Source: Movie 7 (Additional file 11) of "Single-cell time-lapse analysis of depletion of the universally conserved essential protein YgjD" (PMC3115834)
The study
The authors put the essential Escherichia coli gene ygjD under an arabinose-inducible promoter, switch it off, and follow single cells growing into microcolonies by time-lapse microscopy, tracking the elongation, division and size of each cell.

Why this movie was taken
It is a comparison experiment without gene depletion. Wild-type E. coli MG1655 was precultured in LB medium and placed on an LB agar pad containing 2.5 µg/ml chloramphenicol, an antibiotic that inhibits translation; the authors give this dose as the minimum inhibitory concentration. Single panel, greyscale transmitted light (it looks like phase contrast, with cells dark on a grey background; the paper does not name the mode). There is no fluorescent marker. Cells grow in a flat layer at 37 °C. 100 frames, one every 4 min, so about 6.6 h, played in 10 s; some frames in the file may be duplicates. No clock is printed. Scale bar 5 µm.

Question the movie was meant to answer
How do wild-type cells grow and divide on this translation inhibitor, and what, if anything, happens to their size over successive generations?

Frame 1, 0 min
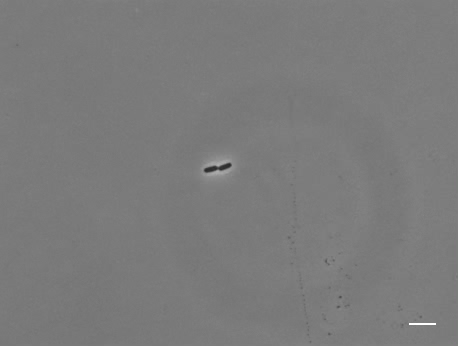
The founder is a wild-type E. coli that has just divided or is finishing division: two short rods, each about 2.5 µm long and 1 µm wide, still lie end to end with a deep constriction between them and a slight bend at the junction. Whether the septum has fully closed cannot be resolved here. Both halves are evenly dark and smooth-edged, as expected of intact, dense cytoplasm.

Such a rod grows by inserting peptidoglycan along its side walls at roughly constant width, while ribosomes supply the new protein that makes up most of its dry mass. The FtsZ ring then recruits the machinery that builds a septum at mid-cell, giving two equal daughters. In rich medium at 37 °C this cycle normally takes about 20 min, and fast-growing cells are large.

Chloramphenicol binds the 50S subunit and blocks peptide-bond formation, so at this borderline dose it should slow protein synthesis and perhaps not stop it. The experiment asks whether elongation and division slow together, keeping size steady, or uncouple, making descendants shorter or longer. The pair's size and near-complete septum probably still reflect drug-free growth in the LB preculture, so this frame serves as the baseline; one image cannot show a growth rate.

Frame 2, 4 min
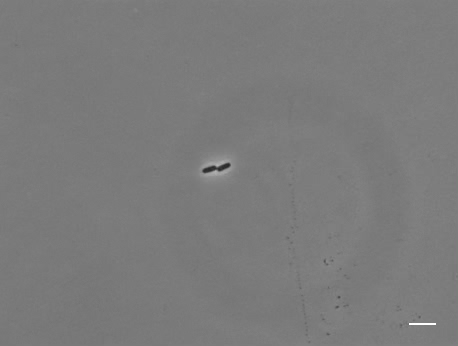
The two halves now behave more like separate daughters. Their facing poles have slipped slightly sideways, so the rods sit in a shallow step rather than meeting tip to tip. A shared, continuous wall would resist that offset, so the septum has probably closed and amidases are cutting the remaining peptidoglycan between the new poles. The junction is still too narrow to resolve, so a last wall link may remain.

Elongation is barely detectable: each rod has lengthened by a few percent at most, close to the measurement limit, with its width unchanged. Cells doubling every 20 min would gain about 15% in 4 min, so growth already looks slower than in drug-free LB. Chloramphenicol entering the cells and stalling ribosomes would explain this, but so would a brief lag after transfer to the pad; one interval cannot separate them. Finishing this division probably needs little new protein, since the division machinery was assembled beforehand.

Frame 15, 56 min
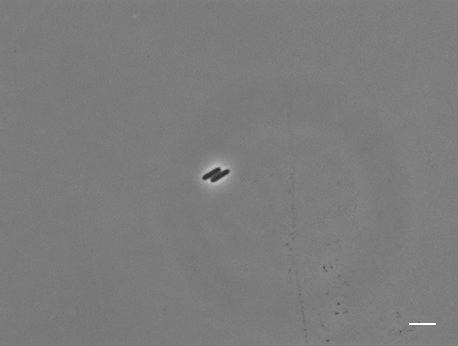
Both daughters keep growing, but slowly, and neither has divided. Each has elongated steadily by about 45%, from about 2.7 µm to 3.9 µm, at nearly constant width, which implies a length-doubling time of roughly 95 min, if anything slightly slower after the first 15 min. In drug-free LB, two rounds of division would normally fit into this interval. Slow growth lasting this long makes a brief transfer lag less likely and fits chloramphenicol slowing translation without stopping it, so protein and envelope synthesis continue at a reduced rate.

Neither rod shows a clear constriction, so division has been delayed along with elongation; whether the cells will divide at their usual length is still open.

Separation is now complete: the new poles slid past each other by 12 min, and the sisters lie side by side, overlapping along most of their length. Their outer poles are no farther apart, so elongation has gone into this overlap, probably because pad friction and surface adhesion favour sliding over pushing outward.

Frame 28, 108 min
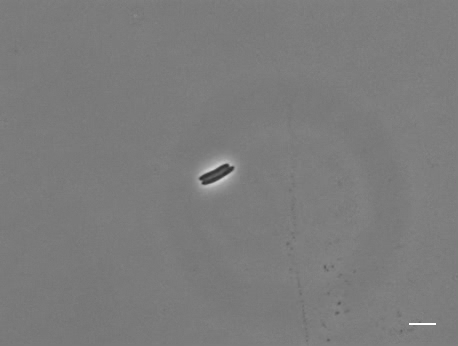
The two sisters are still elongating without dividing, so growth and division have begun to uncouple. Each rod lengthens from about 4 to 6-7 µm at nearly constant width and shows no clear constriction. That is more than twice its length at birth, and longer than the founder pair end to end (about 5 µm), so at this stage division is delayed more than elongation.

Elongation also speeds up, but only late in the interval: each cell gains roughly 20% by 80 min, about the earlier pace, then nearly 40% by 108 min, a length-doubling time near 1 h. In other work, E. coli under sublethal chloramphenicol raises its ribosome content [PMC7483510; PMC13622061]; such adaptation could explain the recovery, as could weakening drug exposure. Division may lag because FtsZ or other division proteins accumulate too slowly, or because chromosome replication and segregation are late; without markers these cannot be separated.

The sisters have slid into almost complete overlap, and now their outer poles advance together.

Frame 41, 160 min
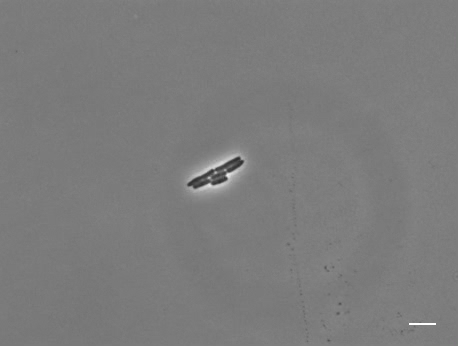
Division, held back until now, starts to catch up, so the uncoupling seen earlier was largely a delay. Both sisters constrict near mid-cell by 124 min, at about 7.5-8.3 µm; one has divided by 128 min and the other by 136 min, giving four cells of roughly 4-4.8 µm. Two of these four divide again by 152 min, barely 20 min after their birth. At 160 min there are six cells: four short ones of about 3-3.5 µm and two still undivided at about 5-5.5 µm, one of them narrowing near its middle.

Elongation does not surge to match. Summed cell length rises about 1.9-fold over the 52 min, a doubling time near 55-60 min, while cell number triples. Average cell length therefore falls to about 4 µm, but unevenly between relatives.

The long cells had probably built up replicated chromosomes or division proteins, allowing some second septa to form soon after the first; neither is labelled here. Elongating cells also slide past their new neighbours, starting to broaden the two-row cluster into a flat microcolony.

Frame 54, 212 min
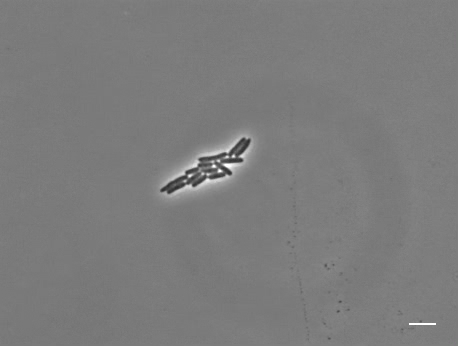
Growth and division now run at roughly matching rates, so the population is moving past the earlier delay and catch-up. Summed cell length about doubles in 52 min, slightly faster than before, and six cells become about 13. Elongation dominates until about 184 min. One of the two cells left undivided earlier splits by 168 min, but the other, at the colony's leading end, reaches about 7 µm before dividing by 188 min, so the catch-up round is strongly staggered between close relatives. Several more cells divide between 188 and 212 min. Most separate cells are now about 2.7-4.5 µm long, with a few longer ones of 5-6 µm, possibly already septating. Size shows no continuing decline. Translation is probably held at a partly inhibited level that still supplies both envelope growth and division; ribosome occupancy is not visible.

Elongation first stretches the colony along its axis from about 11 to 17 µm. From 196 min the files buckle: a central cell swings out and an end pair pivots. Adhesion and friction probably resist axial pushing, so compressed cells rotate at their weak pole-to-pole contacts, and growth increasingly broadens the colony.

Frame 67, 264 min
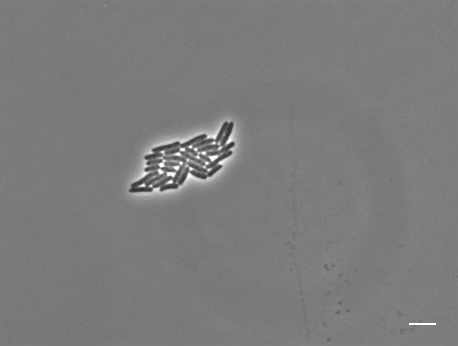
Growth and division remain closely matched, so the population keeps a steady size pattern about one generation after the catch-up. About 13 cells become roughly 28-30 in 52 min, while their summed length rises about 2.2-fold and the area they cover, gaps included, about 2.4-fold. The doubling time is thus about 45 min, a little shorter than before. Most separate cells are still about 2.5-4.5 µm long, with a few near 5 µm that may be septating, so size is not drifting down or up. Divisions are spread across the interval: a long cell on the colony's lower flank splits by 256 min, for example, while others are still elongating. Translation therefore appears partly inhibited but perhaps still recovering, though drug exposure inside the cells is unmeasured.

The colony mostly widens, and lengthens only about 20%. The cell that had swung out realigns with its neighbours by 220 min, its gap closing. Between 256 and 264 min a lower-edge pair pivots sharply crosswise, opening a notch, probably as compressed cells suddenly slip past friction. The paler interior cells probably reflect phase-contrast shading, as their outlines stay intact.

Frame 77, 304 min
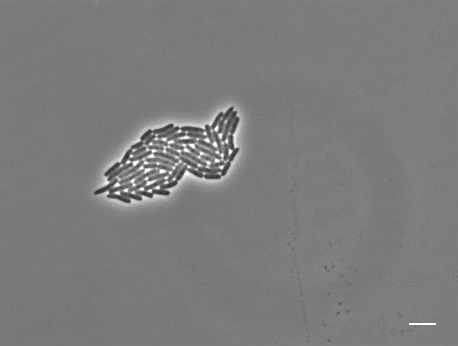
The cells keep growth and division matched for a full generation, now completed faster. The area they cover and their summed length both double in these 40 min, so growth has quickened from a doubling time of about 45 min in the previous interval. Cells rise from roughly 28-30 to about 60-65, though tight packing makes the count approximate. Most remain about 2.5-4.5 µm long with unchanged width, so there is no sign of progressive shortening or filamentation. Partial translation inhibition still slows biomass production and division together, but its grip seems to be loosening, through adaptation or falling drug exposure.

Division and crowding reshape the colony. The two long cells at its protruding end have divided by 276 min, and by 284 min their descendants lie in a side-by-side fan. Along the lower flank, end-to-end cells swing into an overlapping, shingle-like row, mostly between 276 and 284 min, with more joining by 304 min. A chain beside the fan kinks outward from 296 min. Continued elongation probably loads these pole-to-pole contacts until they pivot. The notch persists, and the cells still appear to form one layer.

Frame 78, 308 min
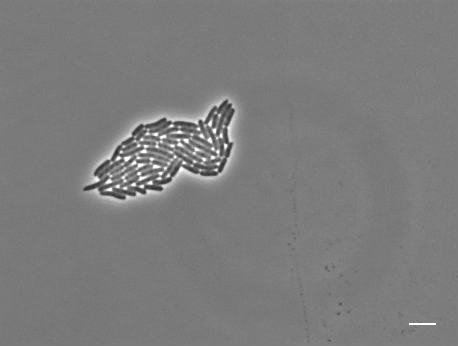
The cells keep elongating at the pace just reached: the colony covers about 7% more area after 4 min and lengthens by about 4%, from roughly 30 to 31.5 µm between its extreme tips. A 7% gain fits a doubling time close to 40 min, still well short of drug-free growth. No new division can be called confidently in this one interval, and lengths and widths look unchanged. Chloramphenicol therefore still appears to hold the population at a partly inhibited rate.

The clearest change is mechanical. In the kinked chain below the fan, the outward-pointing cell swings to lie more nearly parallel to the colony edge, so the kink begins to close. Its neighbours' elongation has probably turned it about its weak end contact. The fan, shingle-like row and notch keep their arrangement, suggesting cells there are moving together. The colony's larger overall shift could be sample drift and is not evidence of motility.

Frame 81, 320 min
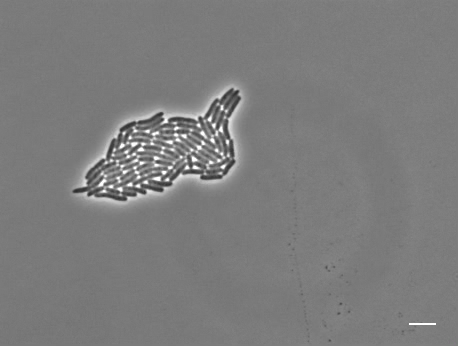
The cells keep growing at the same reduced rate, and the pressure this generates now buckles the colony edge. Over 12 min the tip-to-tip length rises from about 31.5 to 36 µm, about 14%, while covered area grows about 24%, a doubling time near 39 min; growth therefore goes into widening as well as lengthening. Division also continues: by 316-320 min the fan shows clearer gaps separating an outer tier of short rods from an inner one, so several of its cells have probably divided or finished separating. Most cells remain 2.5-4.5 µm long, so chloramphenicol still slows growth and division without a visible drift in size.

The notch rearranges abruptly between 312 and 316 min. A short cell turns crosswise at its apex while a neighbour swings across its mouth, partly filling it, probably because compressed cells suddenly overcame friction. The kink beside the fan straightens by about 312 min, but the next cell down then juts outward at the corner, so bending has shifted along the chain rather than disappeared.

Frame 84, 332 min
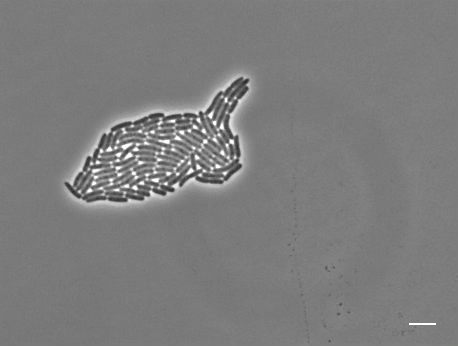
The cells keep turning slowed but steady biomass production into both elongation and division. Several long cells split at ordinary lengths: by 328 min, the outer rod on one side of the fan has become two short cells, and long cells along the upper flank have also become end-to-end daughters. Most cells still measure about 2.5-4.5 µm at constant width, so partial translation inhibition is producing no visible size drift.

Covered area grows about 25% in 12 min, but tip-to-tip length only about 9%, to about 39 µm, because much of the growth goes into widening and into turning cells. The solitary cell at the end opposite the fan pivots steadily by about 45°, probably pushed by neighbours around its inner-pole contact. On the upper flank, the protruding daughters fall into line by 332 min, smoothing that edge. The cell across the notch curves and swings outward, mainly from 324 min, suggesting that compression is bending its elastic wall as well as rotating it. The cells still appear to form one layer.

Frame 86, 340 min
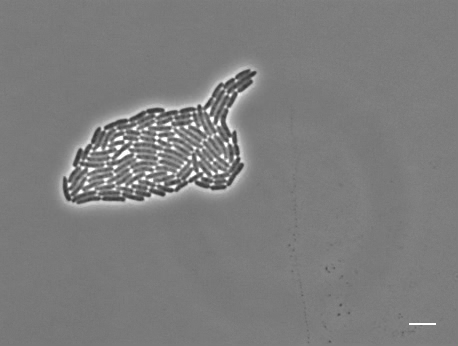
The cells continue dividing at ordinary lengths while elongation reshapes the crowded edge. The long cell on the flank below the fan shows a mid-cell gap by 340 min, making two short rods, and the rods beyond the notch also look newly subdivided. Most cells remain about 2.5-4.5 µm long at unchanged width, consistent with steady, partial translation inhibition.

The curved cell across the notch now appears as two end-to-end rods. Its earlier curvature may therefore have been bending at a forming septum, and need not mean that compression flexed its wall.

Tip-to-tip length increases about 8%, to about 42 µm, while covered area gains about 16%, a doubling time near 37 min, so growth is shared between length and width. The solitary end cell pivots another 30° or so by 340 min, folding against the colony edge. At the opposite end, the fan lengthens and its outer tier tips away from the inner one, probably because end-to-end contacts yield more easily than side-by-side ones.

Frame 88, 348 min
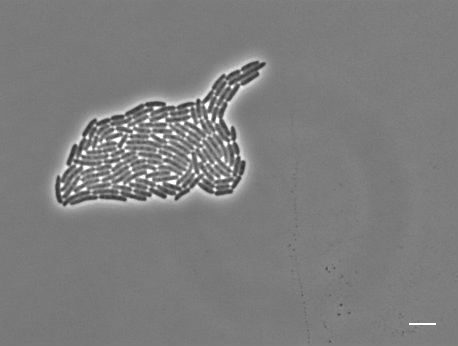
The cells keep turning slowed biomass production into matched elongation and division. Tip-to-tip length rises about 9% in 8 min, to about 46 µm, the main body also widens, and covered area gains about 16%, a doubling time near 38 min. Most cells still measure 2.5-4.5 µm at constant width, so there is no visible size drift.

Several rods divide at ordinary lengths: a long upper-flank cell is two end-to-end rods by 348 min, as is the roughly 4.7-µm rod at the corner beside the notch. Long rods at the base of the fan also show new gaps. The corner daughters lie at an angle, probably because their fresh junction hinges easily under load.

Interior cells elongate and slide into the largest gap, which shrinks, so growth pressure also improves packing. The rod beside the notch swings its free pole outward, while the solitary end cell has nearly stopped turning, now braced along the colony edge.

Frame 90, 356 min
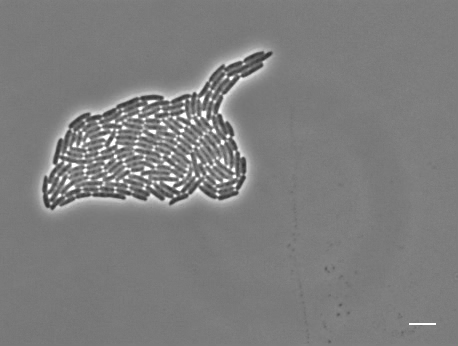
The cells sustain slowed but matched growth and division. Tip-to-tip length rises about 10%, to roughly 50 µm, and covered area gains about 17%, a doubling time near 36 min. Undivided upper-flank rods lengthen by about 12-16%, one from about 3.7 to 4.2 µm, directly supporting growth near that rate with some spread between cells. Most cells remain 2.5-4.5 µm long; one lower-flank rod nears 6 µm without a clear gap, probably normal variation in division timing rather than filamentation.

The fan has become a narrow arm that lengthens along its axis without buckling, probably because its free tip meets little resistance. Edge cells near the body's corners instead swing toward the local border: the upper corner rod at the end opposite the arm turns by about 20-25°, and the rod beside the notch flattens outward, mostly after 352 min. The gap beside the crosswise interior rod persists, so the packing improvement noted earlier is incomplete.

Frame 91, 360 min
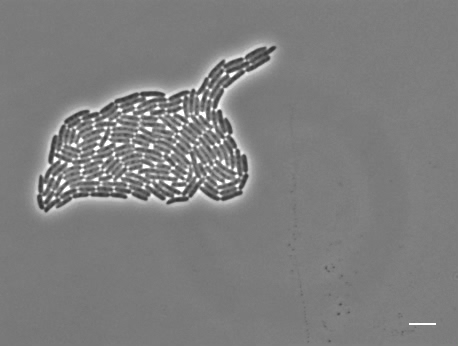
The cells keep dividing at about the same slowed pace, and two late dividers now finish. The roughly 6-µm lower-flank rod has become two end-to-end daughters of about 3 µm, which supports the earlier reading that it was late to divide rather than filamenting. The rod braced along the end of the colony opposite the arm also shows a clear gap, making two short cells. Most other cells keep their usual lengths and width.

Tip-to-tip length rises about 4% and covered area about 8% in 4 min, as expected for a doubling time near 36 min. Undivided upper-flank rods lengthen by 6-7%, close to that, so chloramphenicol's partial block appears stable on this timescale.

The rod beside the notch turns another 10-15° toward the border, probably because growing neighbours push its free pole. The arm still extends without buckling, while the interior gap beside the crosswise rod persists.

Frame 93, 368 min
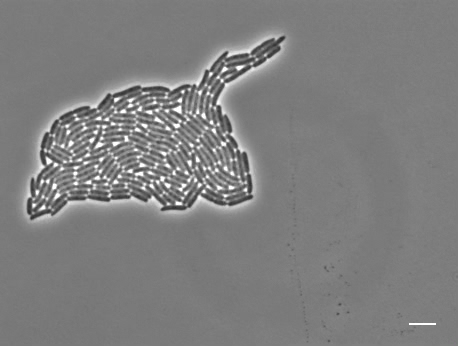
The cells continue growing and dividing at the slowed, steady rate, and new daughters appear at ordinary lengths. The long rod on the edge opposite the arm, still single at 364 min, is two end-to-end cells of about 3 µm by 368 min. One of the arm's outer rods has also become two short cells. Tip-to-tip length rises about 10%, to roughly 58 µm, while covered area gains about 16% and undivided upper-flank rods lengthen by about 14-17%, so single cells and the whole colony agree on a doubling time near 37 min. Partial translation inhibition therefore still shows no visible effect on size from one generation to the next.

Elongation also forces edge cells to turn. The corner cell farthest from the arm swings about 25° to close off that end of the colony, whereas an upper-flank cell steepens and juts outward, probably squeezed by its end-to-end neighbours. A rod in the arm likewise projects its free pole, and gaps persist between adjoining files, so the arm is no longer extending entirely without buckling.

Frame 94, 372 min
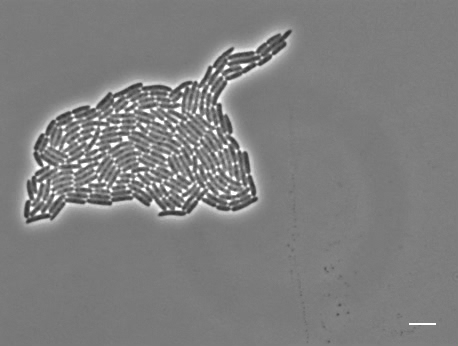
The cells keep converting slowed protein synthesis into both elongation and division. Tip-to-tip length rises about 4%, to between 60 and 61 µm, and covered area about 8%; two undivided upper-flank rods, now about 5.5 and 5.9 µm long, lengthen by roughly 6-8%, so both fit a doubling time of 35-40 min. In the arm, a lower-edge rod of about 5.5 µm now shows a clear gap and appears as two short cells; a roughly 5-µm rod on the lower flank near the corner on the arm's side also becomes two. Most cells still divide at their usual lengths, so chloramphenicol shows no new effect on size.

At the end opposite the arm, a curved edge cell now appears as two rods meeting at an angle, its bend probably having marked a forming septum. The short cell above it tilts 10-15° inward, probably pivoting on weak end contacts as the flank bulges. Interior gaps persist, so growth is still pushing files apart in places as well as packing them.

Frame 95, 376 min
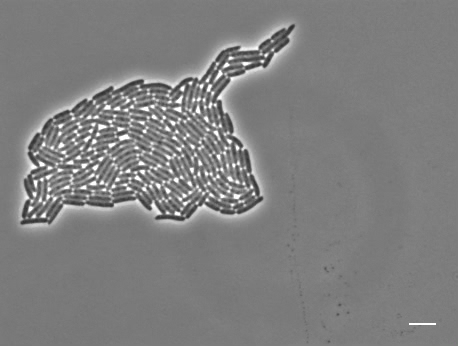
The cells keep growing at the slowed, steady rate, and most of the visible change is mechanical. Tip-to-tip length rises about 3%, to roughly 62.5 µm, and covered area about 8-9%. Three undivided upper-flank rods lengthen by about 6-7%, a little under the 8% expected for a 36-min doubling and within measurement error. Few new septa can be called confidently, and cell sizes look unchanged apart from a few long edge rods near 6 µm, so translation still seems only partly limited.

The upper-flank rod that jutted outward folds back by about 20-25° into the border, while its next neighbour steepens by about 10°. Compression has probably passed along the chain through weak end contacts. In the arm, the projecting rod likewise turns to lie along the arm, meeting the cell behind it at an angle; this bend may be a fresh division junction. A lower-edge rod instead swings about 25° crosswise, so the arm continues to buckle. The interior gap persists, changing shape as surrounding rods shift.

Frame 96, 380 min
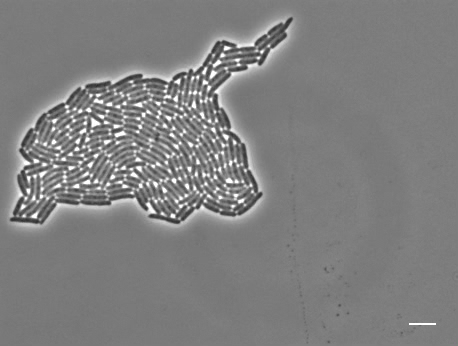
The cells keep growing at the slowed, steady rate, and crowding again turns growth into rotation. Tip-to-tip length rises about 3%, to roughly 64 µm, while covered area gains about 8%, which fits a 36-min doubling and shows no new slowdown. Most cells keep their usual size. Several edge rods have reached about 5.5-6.5 µm, including two on the upper flank, one on the lower flank and one at the end opposite the arm, and are probably just late to divide.

The crosswise interior rod now appears as two short, misaligned cells, while the gap beside it enlarges, so local packing has loosened there. Near the colony centre, two small dark spots appear at the ends of tightly packed rods. They could be poles tipping out of the plane under pressure, but one frame cannot show whether this lasts.

On the upper flank, one rod flattens by about 20° as its neighbour, farther from the arm, steepens by about 10°, suggesting that compression is still passing along the chain. In the arm, the outer rod swings roughly 30° about its end contact, sharpening the bend. That supports the earlier suggestion of a fresh division junction: the two cells hinge freely, so they probably share no rigid wall.

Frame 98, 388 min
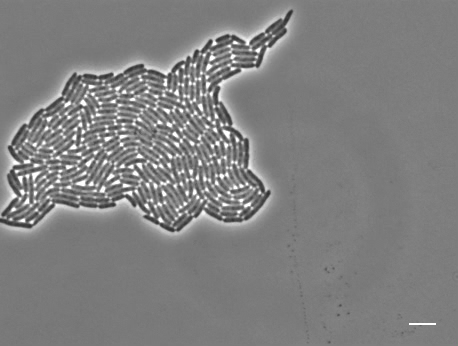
The cells keep growing at the slowed, steady rate, and late divisions continue. The unusually long rod on the lower flank separates into two cells by 384 min, supporting delayed division over filamentation; the one at the end opposite the arm, now just over 6 µm, still shows no clear gap. Rods of about 5 µm on the upper and lower flanks also become end-to-end daughters by 388 min. Tip-to-tip length rises at least 4%, to about 67 µm, while covered area gains about 16% in 8 min, a doubling time near 36 min. Nothing suggests that chloramphenicol is newly slowing growth.

Interior rods slide and turn into the large gap beside the former crosswise cell, mostly filling it by 388 min, so the loosening there was temporary. The dark spots near the colony centre vanish at 384 min and a fainter pair returns at 388 min, so any tilting of cells there is not yet settled. In the arm, the steep rod at the sharp bend progressively flattens along its neighbours and the bend opens, while elongating steep files broaden the arm's base. Growth pressure is probably realigning these cells, although an upper-flank corner rod steepens and protrudes further.

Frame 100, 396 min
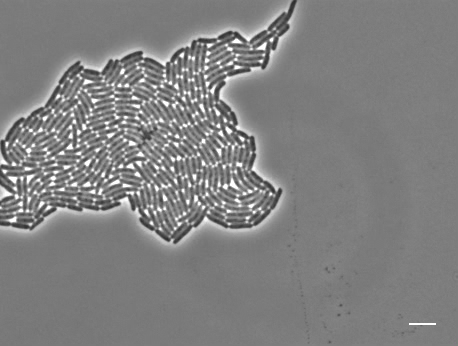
The colony is probably starting to leave its single layer. Dark spots near the centre of the crowded interior, intermittent and faint up to 388 min, become distinct by 392 min and merge into a patch across several rods by 396 min. Overlapping or tilted cells would produce this contrast, so in-plane pressure has probably begun to overcome adhesion and push cells out of the plane there. In other E. coli microcolonies under agarose, the first out-of-plane cells also appear near the colony centre [PMC4208374]. A lone lysing cell would more likely turn pale. The earlier single-layer description no longer safely covers this spot.

Growth itself shows no slowdown: the part of the colony still in view covers about 16% more area after 8 min, and the body deepens about 15% across its short axis. Total length and width can no longer be compared because the colony reaches the field edge at both ends. On the upper flank, a rod that lay along the border swings steeply upright, mostly after 392 min, alongside a neighbour, and an arm rod also turns outward. The long rod on the end opposite the arm now appears divided, and most cells keep their usual size.

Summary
Wild-type *E. coli* elongate at constant width and divide near mid-cell; chloramphenicol stalls ribosomes and slows the protein supply for both. At 0 min the founder is a nearly divided pair, each half about 2.5 µm long. Through 56 min both cells elongate slowly (length doubling about 95 min) without dividing. By 108 min growth has quickened to about one doubling per hour, but the cells reach 6-7 µm still undivided. Both divide between 124 and 136 min at about 7.5-8.3 µm. A second round follows unevenly: two of the four cells divide by 152 min, a third by 168 min, and the last only by 188 min, at about 7 µm. From 212 min elongation and division stay matched, most cells being 2.5-4.5 µm long. Growth keeps quickening: the doubling time falls from about 50 min (160-212 min) to 40 min (264-304 min) and 36-37 min at the end. Partial translation inhibition probably explains the slow pace, and a gradual recovery the quickening.

Growing cells push on one another, so files slide, buckle and pivot at their end contacts. This builds a crowded colony with an extended arm. Dark spots near its centre, intermittent from 380 min and a distinct patch by 392-396 min, probably mark the first cells leaving the single layer.

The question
The movie answers this largely. These cells grow and divide throughout, more slowly than drug-free cells: in the same study's movie of MG1655 on a drug-free LB-glucose pad, the colony doubles about every 21 min. Size changes transiently: cells lengthen to about 8 µm by 124-136 min, whereas the drug-free sisters first divide at about 5-5.5 µm by 32 min. Across the later generations (212 to 396 min) typical length stays near 3.2-3.7 µm, with no progressive shortening or filamentation, although the growth rate rises over the same period. These cells average perhaps 10% shorter than the drug-free ones, a difference close to the measurement error. Slowed growth here therefore did not make cells steadily smaller. The limits are one founder pair, one comparison movie with glucose added, and tight packing that blurs cell ends; a drift of about 10% could be missed, and drug exposure is unmeasured.

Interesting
1. Division lags elongation, then catches up in two overlapping rounds (124-188 min). Replicated chromosomes or division proteins may accumulate meanwhile. Transfer to a pad alone is an unlikely cause, because sisters in the study's drug-free and kanamycin movies divide at about 5 µm within 32 and 48 min. The delay is clear in both sisters here, which share a history; its cause is a guess. Tracking labelled FtsZ and nucleoids in many founders, with and without drug, would test it.

2. Growth quickens continuously under the drug, from a doubling time of about 95 min to 36-37 min, although the dose is described as the MIC. Higher ribosome content, known from other work under sublethal chloramphenicol [PMC7483510], could explain this, as could falling drug exposure. The change is well supported, since colony area, summed cell length and single tracked rods agree; its cause is not. Ribosomal reporters checked against RNA content, and pads aged before seeding, would separate these.

3. Interior cells probably leave the plane at 392-396 min, while the arm extends largely in plane and buckles. In other work such escape begins near the colony centre, where pressure is highest [PMC4208374], and a larger central dark patch also appears late in the drug-free movie, so the drug is probably not the cause. Confidence is moderate, because a dark patch alone does not prove overlap and the movie ends there. Three-dimensional imaging of a membrane label, on pads of different stiffness, would test it; a viability dye would check for a dying cell.

